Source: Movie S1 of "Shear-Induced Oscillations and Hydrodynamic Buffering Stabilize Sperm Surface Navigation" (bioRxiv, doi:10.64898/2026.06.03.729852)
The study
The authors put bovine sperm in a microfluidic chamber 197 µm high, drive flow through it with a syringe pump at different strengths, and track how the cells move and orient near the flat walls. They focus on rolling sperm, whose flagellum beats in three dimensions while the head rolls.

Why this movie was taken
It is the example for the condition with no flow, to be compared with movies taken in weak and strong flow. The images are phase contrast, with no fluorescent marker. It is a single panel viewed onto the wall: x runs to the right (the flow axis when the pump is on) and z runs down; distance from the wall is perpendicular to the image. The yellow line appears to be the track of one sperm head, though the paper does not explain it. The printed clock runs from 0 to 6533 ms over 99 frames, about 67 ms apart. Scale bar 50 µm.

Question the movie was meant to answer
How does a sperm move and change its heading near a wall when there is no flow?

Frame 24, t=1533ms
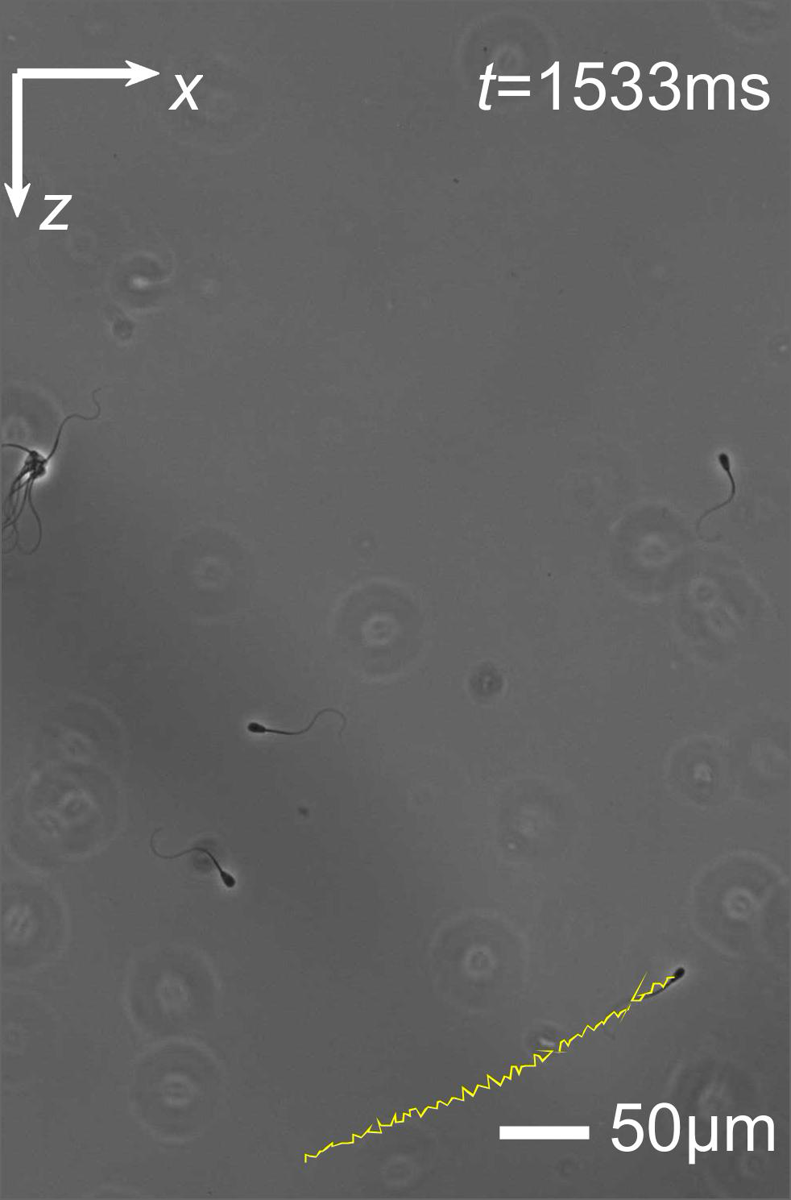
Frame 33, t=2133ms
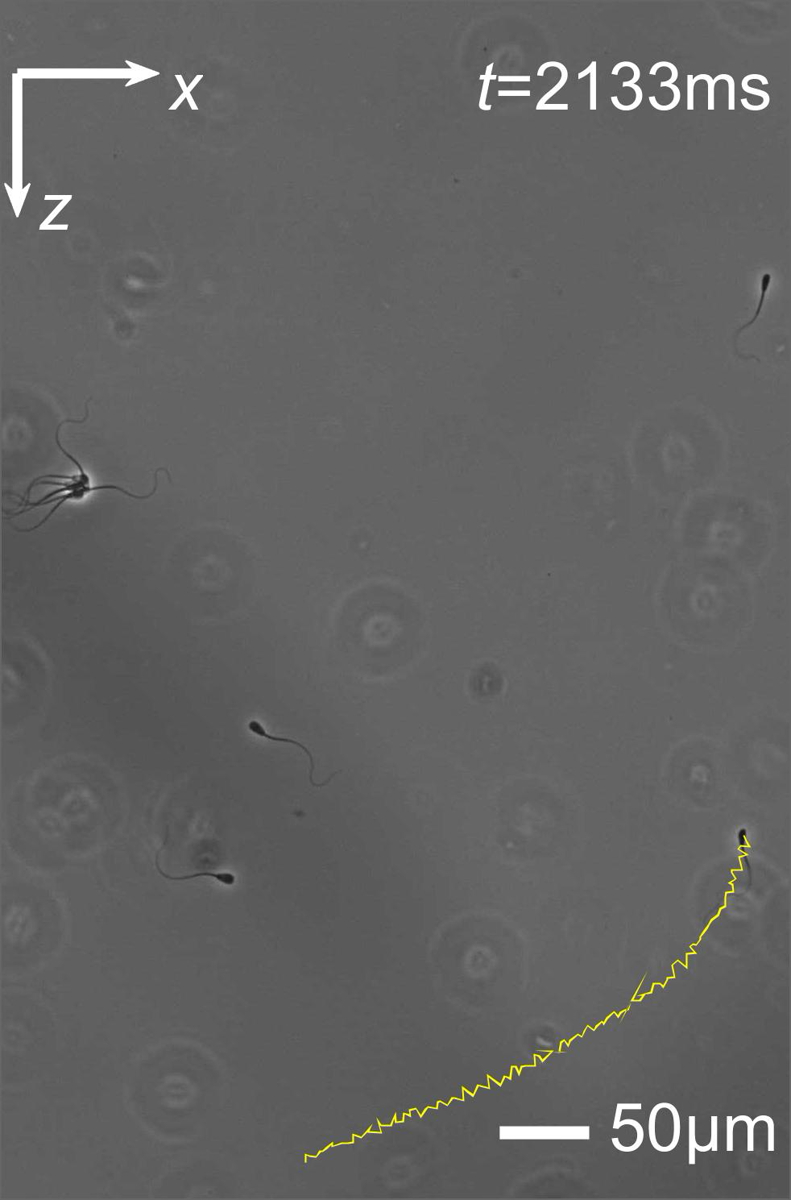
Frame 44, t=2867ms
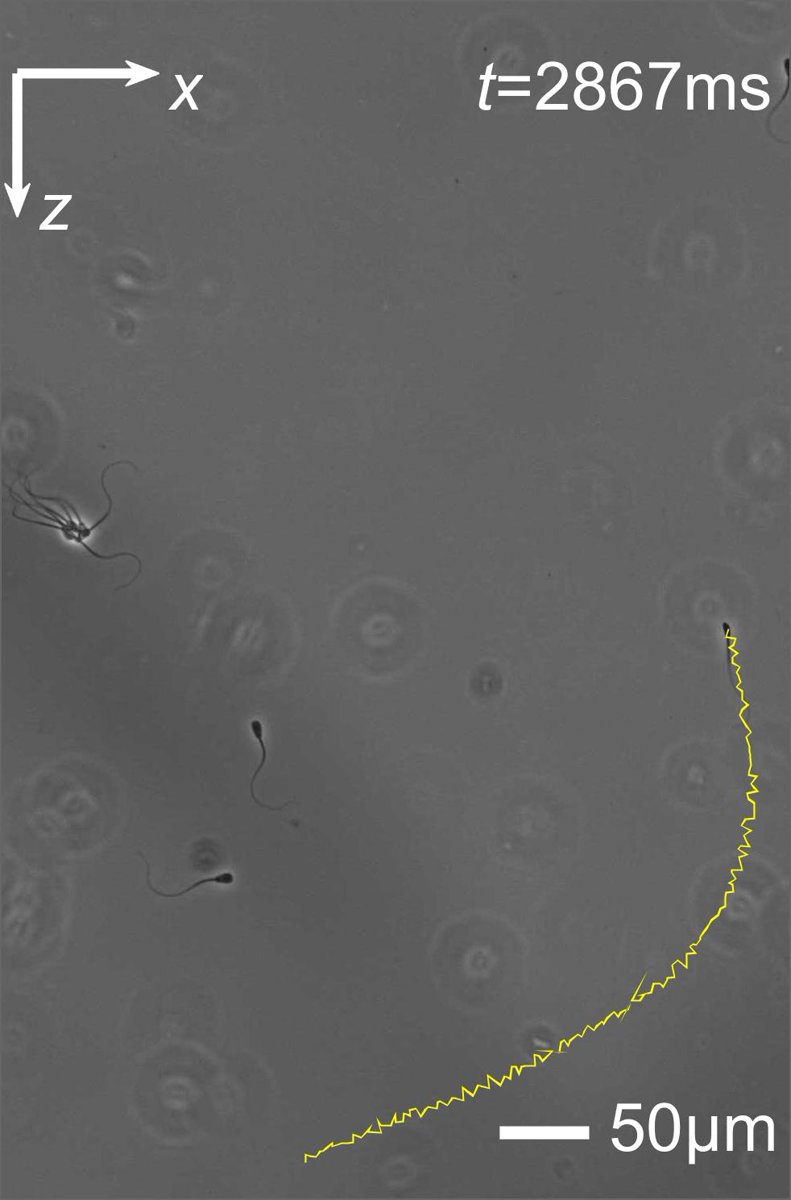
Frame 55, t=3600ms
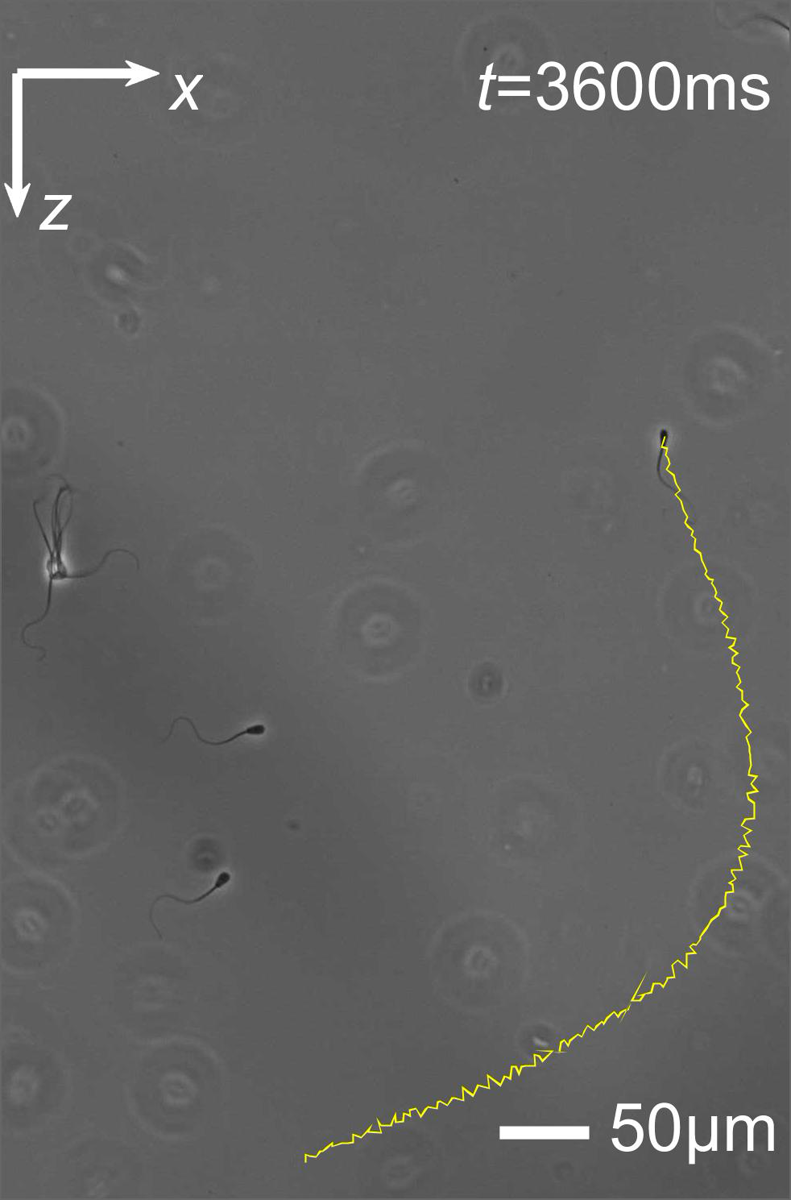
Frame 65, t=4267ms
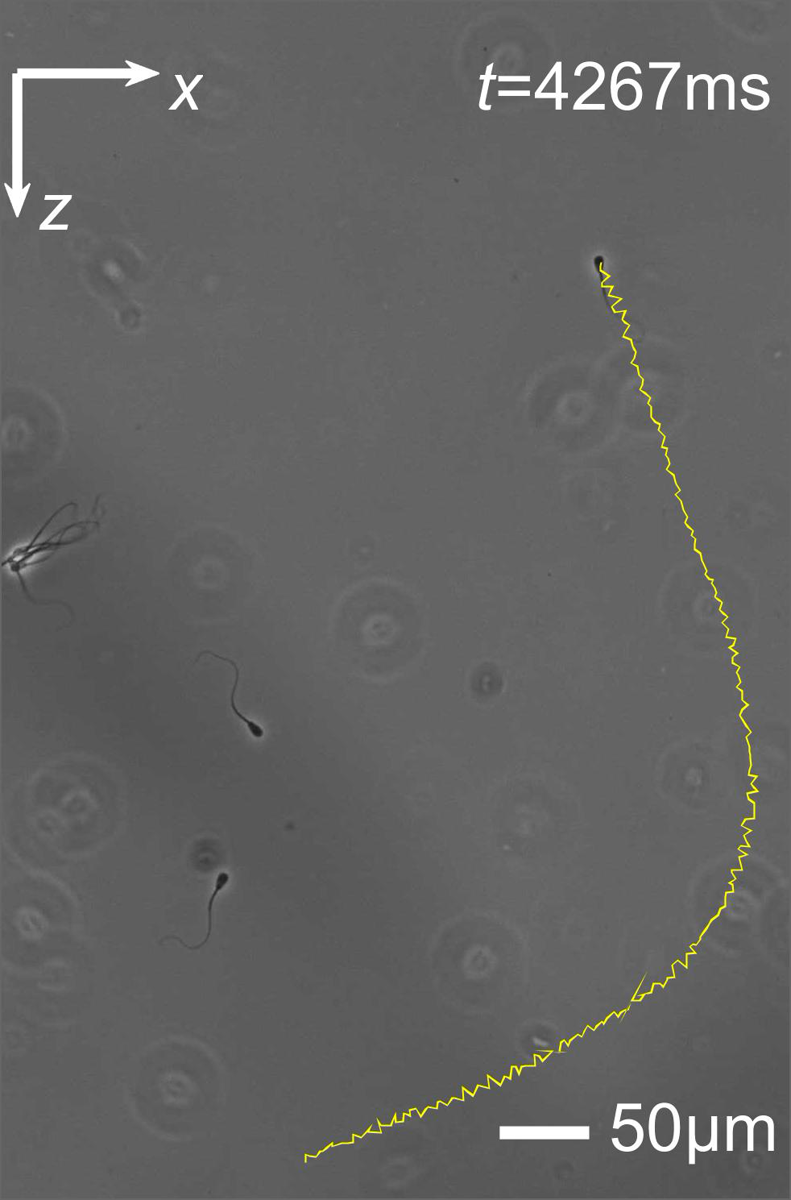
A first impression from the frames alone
A blurred swimmer at another depth bends clockwise, opposite to the in-focus free swimmers. Seen: a ringed, blurred cell moves mainly toward -z past the tethered pair (about frames 34-45), then curves toward +x (about frames 48-65). This is a clockwise turn of roughly 50°, at about 150 µm/s by eye. Established: if a chiral swimmer circles in one sense at one wall, the mirror arrangement at the opposite wall reverses the sense for a fixed camera. Inference: if this cell swims near the far wall, its opposite turn would support wall-induced steering over an intrinsic in-plane bias. Its depth is unknown, and another blurred cell (about frames 1-34) seems to bend anticlockwise, so the evidence is mixed.

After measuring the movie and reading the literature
Blurred sperm turns opposite to in-focus sperm
A blurred sperm, probably swimming along the opposite wall of the chamber, bends clockwise while in-focus sperm bend anticlockwise, as expected for one handed swimmer seen at two facing walls; 5 of 7 turning blurred cells do this, and two slow tight circlers do not.

What is not tested comes first: nobody refocused on each wall, there is no depth calibration, no second no-flow movie, and rolling cannot be scored at 15 fps. The far-wall position and the mechanism are therefore inferred.

The reader's observation is confirmed. The blurred sperm can be followed from frame 13 to 67. It swims at about 159 um/s and turns clockwise by about 99 degrees, 72 of them in the reader's window, with the same sign in every sub-window.

The unknown depth can be constrained. The cell's defocus ring stays at 49 px, and ten stationary ringed objects give 48-52 px. It swims in a plane where things are stuck, most simply the opposite wall.

Counting every turning blurred cell, five of seven turn clockwise and two anticlockwise. In focus, three of five cells turn anticlockwise and two are nearly straight. Among fast turners the contrast is 5/5 against 3/3 (p = 0.018), but that split was made afterwards; with the two slow cells included it is not significant (p about 0.17).

Indirect support comes from Movie S3 under strong flow. In-focus segments drift to +z in 21 of 23, ringed segments to -z in 30 of 38, with 3 going to +z; shuffled frames give no tracks. Segments can repeat a cell, and reversed shear takes part, so this is a test of handedness at two sides, not of no-flow turning.

The simplest reading is geometric: a swimmer whose handedness and wall together set its turning looks reversed at the facing wall. The paper's equation contains this, but its no-flow data show one anticlockwise pinwheel and a falling angle plot, and the figures I opened show no far-wall cells. Symmetry demands the same of any wall-linked handed mechanism, so the rotlet dipole is not proven.

The two exceptions have the same ring size but circle at 72-87 um/s with radii near 55 um, and look steadier than the strongly turning fast cells, though one weak fast turner looks steady as well. Non-rolling bovine sperm are known to circle by beat asymmetry in either sense, and mouse sperm by which face is up. That is the likely but unproven explanation.

The nearest opened paper is PMC4031982, on chirality-driven sideways drift along walls. What is left as new is small: opposite turning of fast bovine sperm in two planes of one no-flow recording. It is an expected symmetry, useful as a control for the authors' model.

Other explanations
1. Bulk swimmer or random turning, not at a wall (about 15%). Dr 0.16 /s allows tens of degrees of wander in 3.6 s, so one bend is no proof. Against: five fast turners share the sign and the ring matches stuck objects.
2. Intrinsic in-plane asymmetry with no wall rule (about 3% for the target; about 70% for the two slow circlers). Non-rolling bovine sperm circle by beat asymmetry (PMC8387022). Circlers are about half as fast with R 46-76 um, and look steadier: successive-frame core correlation 0.83-0.85 against 0.34-0.74 for tracks 1, 5, 6, 7. Against a clean split: fast track 12 looks steady too (0.77, contrast CV 0.11), and slower cells change less per frame anyway.
3. Residual flow or stage drift (under 1%): stuck rings do not move; opposite curvatures coexist in the same frames.
4. Track swap at the crossing or under the yellow line (under 1%): path smooth, CW in each sub-window.
5. Contact with the tethered sperm (under 1%): they are in the focal plane, and the bend continues well after passing them.

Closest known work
Nearest: PMC4031982 (opened, passages): human and bull sperm drift sideways upstream because of beat chirality, spiral along cylindrical walls, and were observed at lower and upper walls of a planar channel. Spiralling in one sense around a cylinder is the same symmetry as opposite camera-frame drift at facing walls. Differs: with flow; passages read do not give the sign at each wall.
PMC8387022 (opened, passages): bovine rolling sperm progress, non-rolling sperm circle by beat asymmetry, CW or CCW. Same two classes; no comparison of walls in passages read.
PMC4354980 (opened, passages): mouse non-rolling sperm circle CCW or CW by which cheek faces up. Different species.
PMC4438609, PMC13078776 (abstract only): E. coli circling near surfaces.
Left as new: no-flow bovine sperm in one recording, with fast cells in two focal planes turning oppositely, at small n. Not found in 7 searches.

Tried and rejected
First automatic in-focus linking mixed the marked cell with neighbours; replaced by seeded tracking and growth of the yellow line; two further seeds found no cell. First static-ring coordinates were wrong; redone. First S2/S3 scale-bar detection failed; set by hand from the views. S2 not used: six moving tracks, some from overlays; the best-scoring goes to -z at 169 um/s, the rest are mixed. Tracks 3, 10, 13 are stuck objects. Time-shuffled S3 detections gave 0 qualifying tracks. Ring matching in S3 peaks at 0.8-1.0 of the expected scale, so S3 ringed cells are only broadly on the far side.

